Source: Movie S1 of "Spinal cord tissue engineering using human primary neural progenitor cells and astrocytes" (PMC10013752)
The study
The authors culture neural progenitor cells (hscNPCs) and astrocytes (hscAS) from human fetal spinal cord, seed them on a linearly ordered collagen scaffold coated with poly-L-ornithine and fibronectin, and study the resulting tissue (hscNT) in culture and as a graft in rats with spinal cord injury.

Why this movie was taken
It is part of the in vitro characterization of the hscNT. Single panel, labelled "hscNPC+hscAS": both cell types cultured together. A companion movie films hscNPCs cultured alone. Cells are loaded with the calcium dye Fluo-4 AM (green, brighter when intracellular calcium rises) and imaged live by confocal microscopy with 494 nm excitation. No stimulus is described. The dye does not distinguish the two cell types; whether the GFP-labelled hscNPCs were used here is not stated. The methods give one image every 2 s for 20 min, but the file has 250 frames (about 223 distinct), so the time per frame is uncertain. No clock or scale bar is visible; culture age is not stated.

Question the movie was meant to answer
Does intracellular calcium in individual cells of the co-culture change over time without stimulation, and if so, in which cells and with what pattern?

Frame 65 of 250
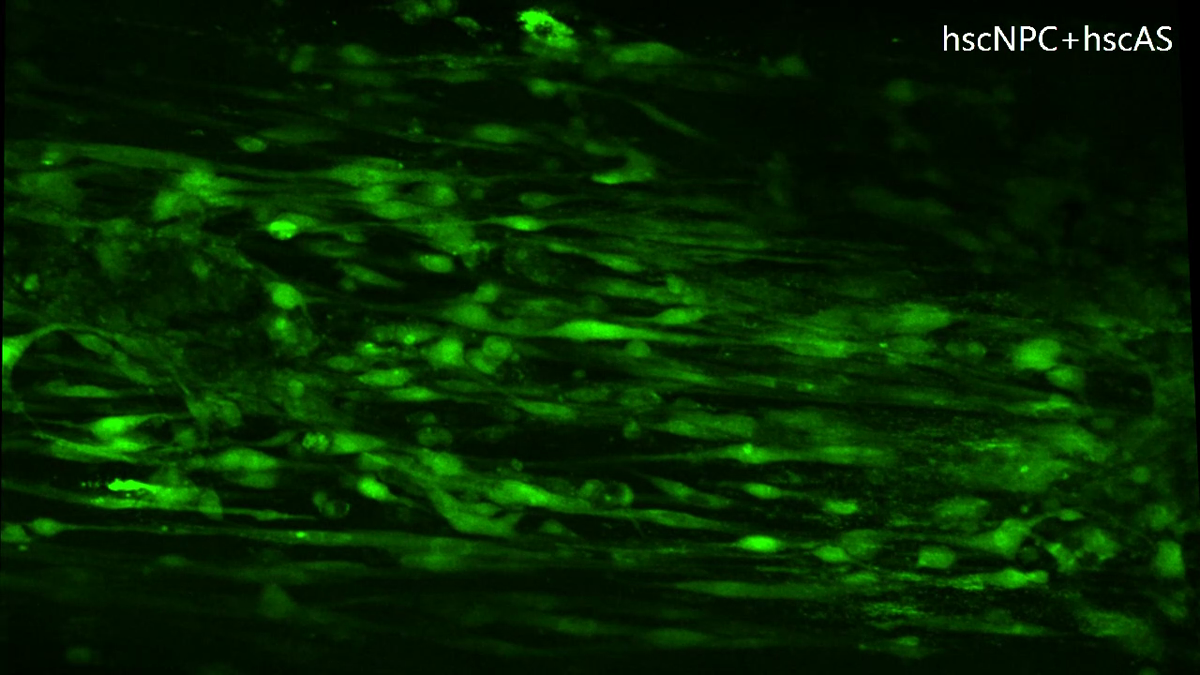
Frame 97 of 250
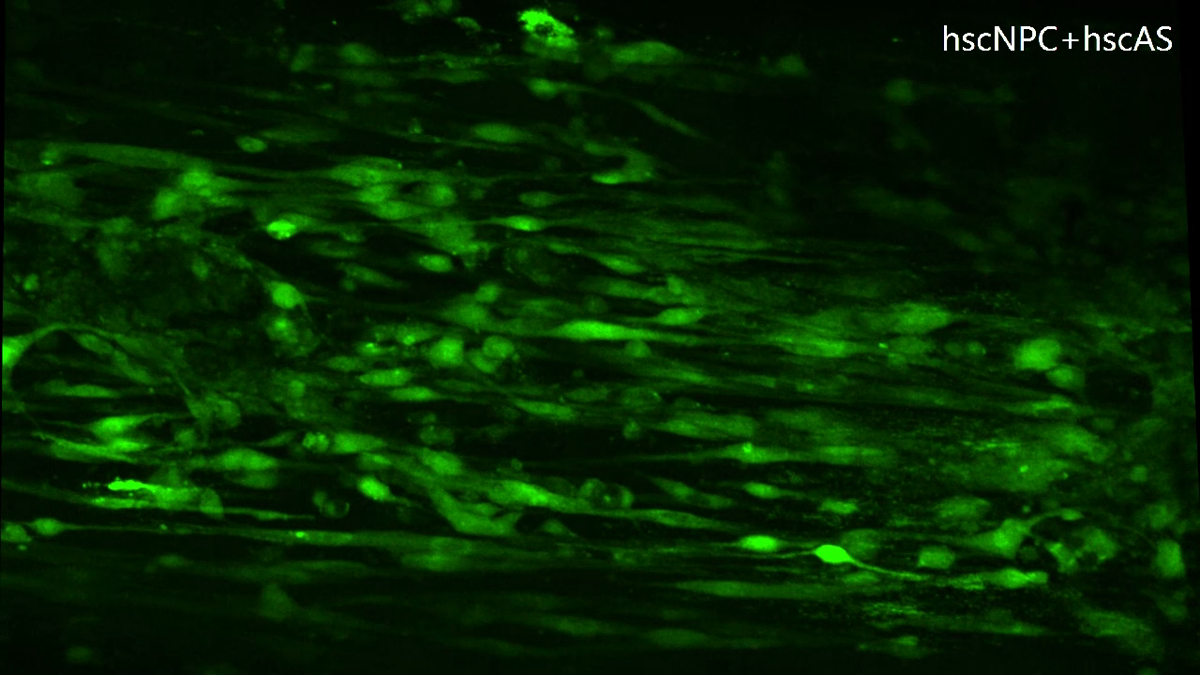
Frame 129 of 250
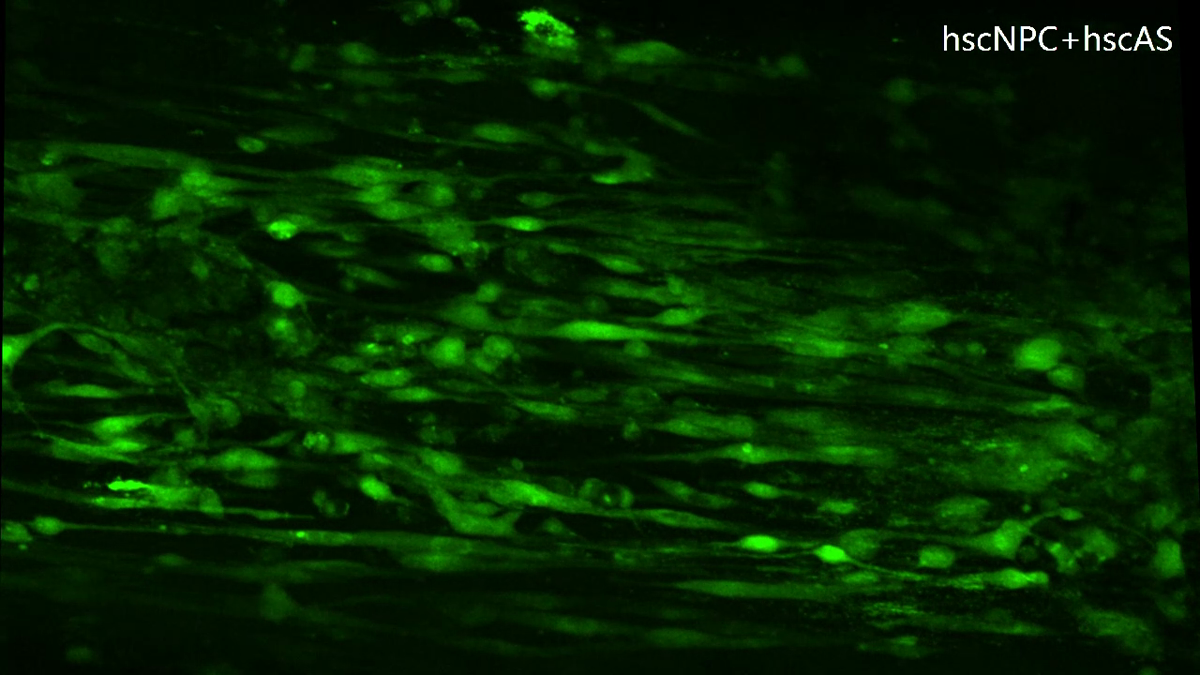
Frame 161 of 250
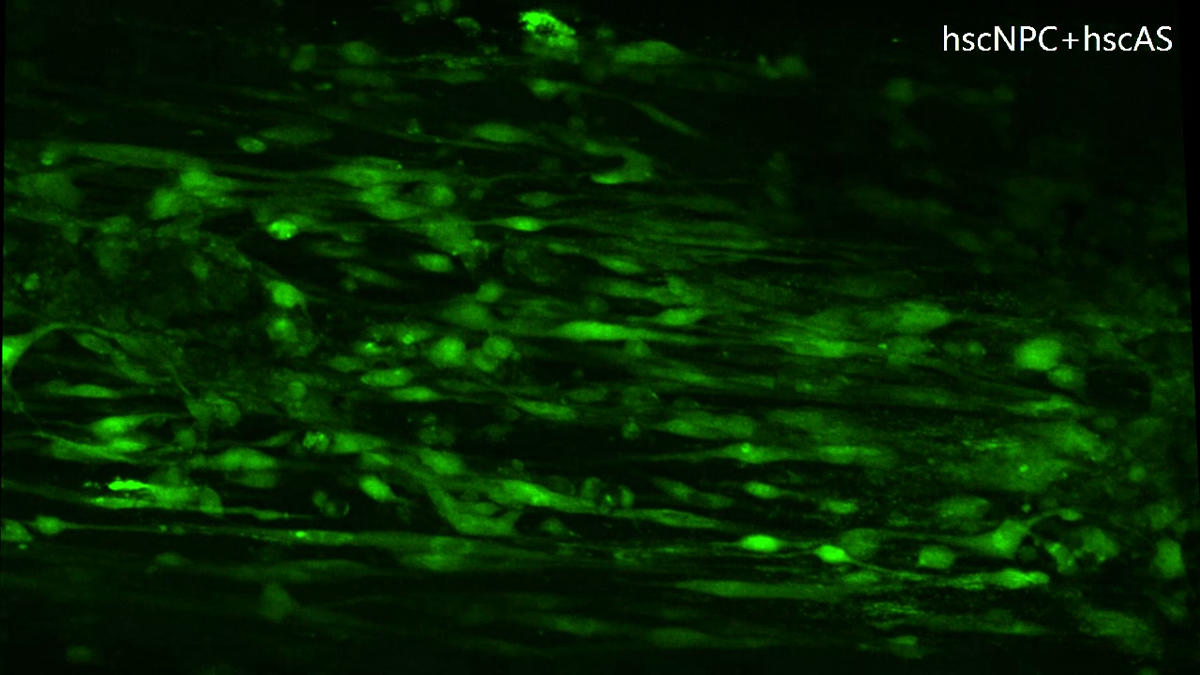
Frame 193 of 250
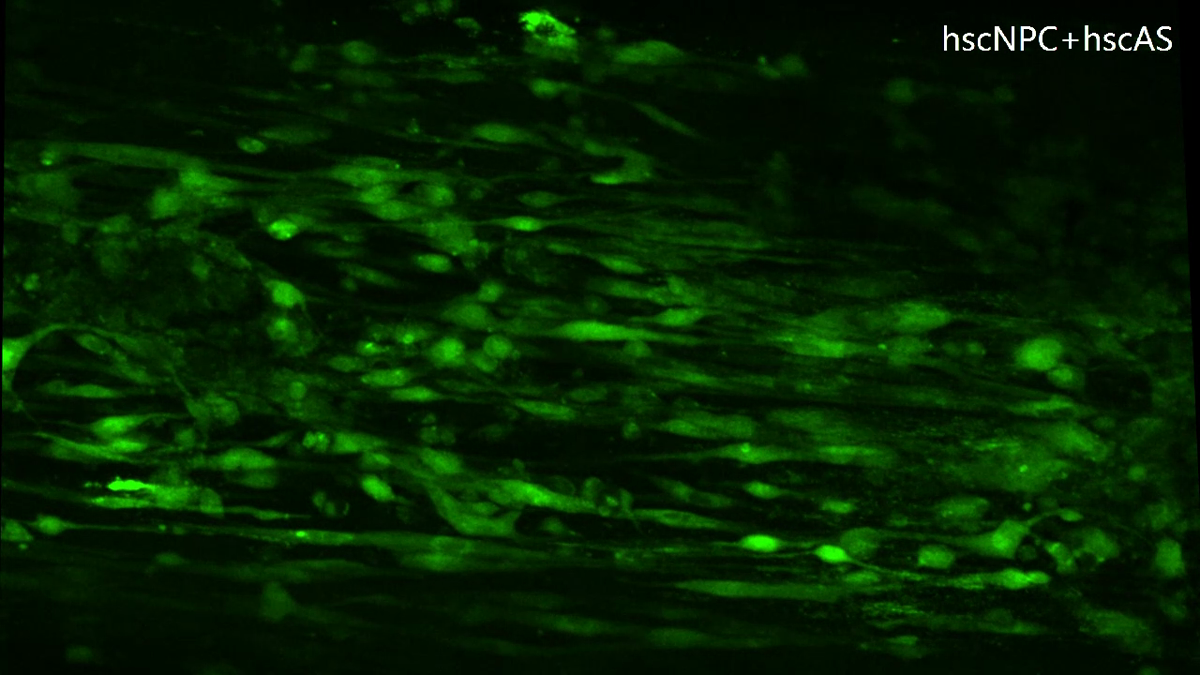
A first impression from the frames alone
A beaded cell becomes a solid, lastingly brighter body and does not recover. In sheets 1 to 57 this cell is a lumpy chain of bright beads with dimmer gaps. By frame 65 it is a continuous, near-saturated body. It stays that way to frame 250, more lens-shaped and apparently brighter late, while the culture as a whole fades by about a quarter. The notes report a bright spindle cell firing from about frame 59 with a decaying soma. If this is that cell, its body did not return to its earlier state; if not, it is an unreported event. A lasting rise with filling of the gaps between beads could be a sustained calcium load with swelling (calcium overload, calpain activity, early injury), or beads relaxing back into a smooth process. Beading of processes under calcium or osmotic stress is known in neurons and glia. The cause here is inference; saturation, a focus shift or a contracting cell gathering dye could look similar.

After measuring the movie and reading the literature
Bright beaded cell flashes, partly fades, brightens again
In a human spinal cord cell culture, one very bright beaded cell did not simply switch on for good: the calcium-dye signal at its edges rose by about a third, lost most of that rise, and then rose again until the film ended, while its core stayed too bright for the display to show the fall.

This concerns one cell, the brightest beaded body in the lower left of the co-culture. What cannot be tested comes first: there is no death marker, volume marker or ratiometric dye, so neither injury nor a true calcium level can be decided from the film.

The sudden brightening is real. In rim pixels that never saturate, signal climbs from 88 at frame 55 to 122 at frame 73, with step noise of 0.6. The cell beneath is flat, the field fades, and there is no shift or focus jump. The response is confined to this cell; the broad cell it touches does not join.

The claim that it never recovers is partly a display effect. From frame 51 on, 13-31% of the body is clipped at the times sampled, so the core looks solid whatever happens. The rim loses most of its rise by frames 152-180: 92% raw, 74% against the cell below, 58% against the field. Three of three groups of pixels, chosen only from frames before the event, agree. But the first reader is partly right. The gap between the beads loses only 48% raw, and almost nothing if corrected for field fading. How fast this cell itself bleaches is unknown. A second rise starts near frame 184 and is still going at the end, so its decay is never seen.

Did it swell? Multiplying the earlier image by one gain and clipping it reproduces most of the peak, with a small excess left over; it fits less well at the trough and the end. A bump on the upper edge steps up near frame 95, while the body falls, and keeps growing; the final outline is wider, mostly on that side. The bead gap had been filling since frame 1. A late change of shape is likely, but its start at frame 57 is not supported.

The best reading is a largely, not fully, recovering spontaneous transient and then an unfinished second rise in a heavily loaded, possibly stressed cell. Stress is inference; high fluo-4 can provoke spikes and a terminal rise in other neurons. Slow spontaneous signals are known in human neuron-astrocyte cultures and in striatal slices.

The paper reports surges without traces, and the seven in vitro figures opened show no calcium data. Lasting rises are not special to this cell: in Movie S2, said to lack surges, two rounded cells brighten abruptly and change outline. No beaded cell there repeats the event. One cell with two rises is an ordinary case.

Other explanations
1. Lasting calcium load with swelling or injury starting at frame 57 (first reader), about 18%. For: gap retains 52% of its rise raw and 95% field-corrected; bump grows; final climb. Against: rim and outline fall back; peak is mostly a gain change; gap filling began earlier. Injury starting later, about 184, is not excluded; no marker.
2. Change of shape (rounding, contraction or rotation gathering dye), about 10%. For: local bump step at frames 94-95, one-sided late widening, poor gain-only fit late. Against: rim segments at event 1 rise by similar factors, 1.26-1.33, bump excepted.
3. Beads relaxing into a smooth process, about 5%. For: gap filling. Against: total signal rises about 20% despite clipping; outer beads persist and no lengthening is seen by eye.
4. Focus or drift, about 4%. For: slow sharpening, 0.45 px late drift. Against: no jump at onset, adjacent cell flat.
5. Saturation or compression alone, about 3% for the rise: unsaturated pixels rise too. It does explain the look of permanence.

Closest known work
PMC10013752 (source, opened): names spontaneous surges in this movie; no single-cell trace.
Nearest outside paper: PMC3342170 (opened in passages): human NT2 neuron/astrocyte cultures with Fluo-4 show unstimulated calcium activity in both cell types over 10 min. Same kind of event; the passages read have no beading, residual rise or shape change.
PMC3893197 (opened in passages): striatal slices, spontaneous slow transients up to about 200 s in astrocytes and putative neurons; different tissue, ratiometric dye.
PMC2835761 (opened in passages): fluo-4 can itself induce spikes in SCN neurons; above 150 uM by pipette, calcium rose until death. Makes dye stress plausible, not shown here.
PMC12502544 (opened in passages): dendritic beads with persistently high calcium after NMDA; provoked, and beads form rather than fill.
PMC9364045 (opened in passages): astrocyte transients of about 9-13 s half-width; apparently shorter, but the frame interval here is uncertain.
PMC7817837 (abstract opening only): calcium rises in expanding blebs.
Left as new: only the detail of one cell, a partly recovering rise then a second rise with a persistent bump.

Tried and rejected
Focus, drift or field-wide gain change. Recruitment of the broad cell: none from x 162. Spread along the cell: half-rise frames 58-62 within the body are unresolved with blended frames. Swelling at event 1: mostly unnecessary beyond gain plus clipping, a small excess remains. Whole-body mean: misleading because 13-31% clips. My first statement that the signal 'mostly faded back' was too broad: it holds for the rim, not for the bead gap, and is weaker after fade correction. A wide low-threshold outline of the right half ran out of the window and is not used. The detector ranked the visible bipolar cell first, frame 91.

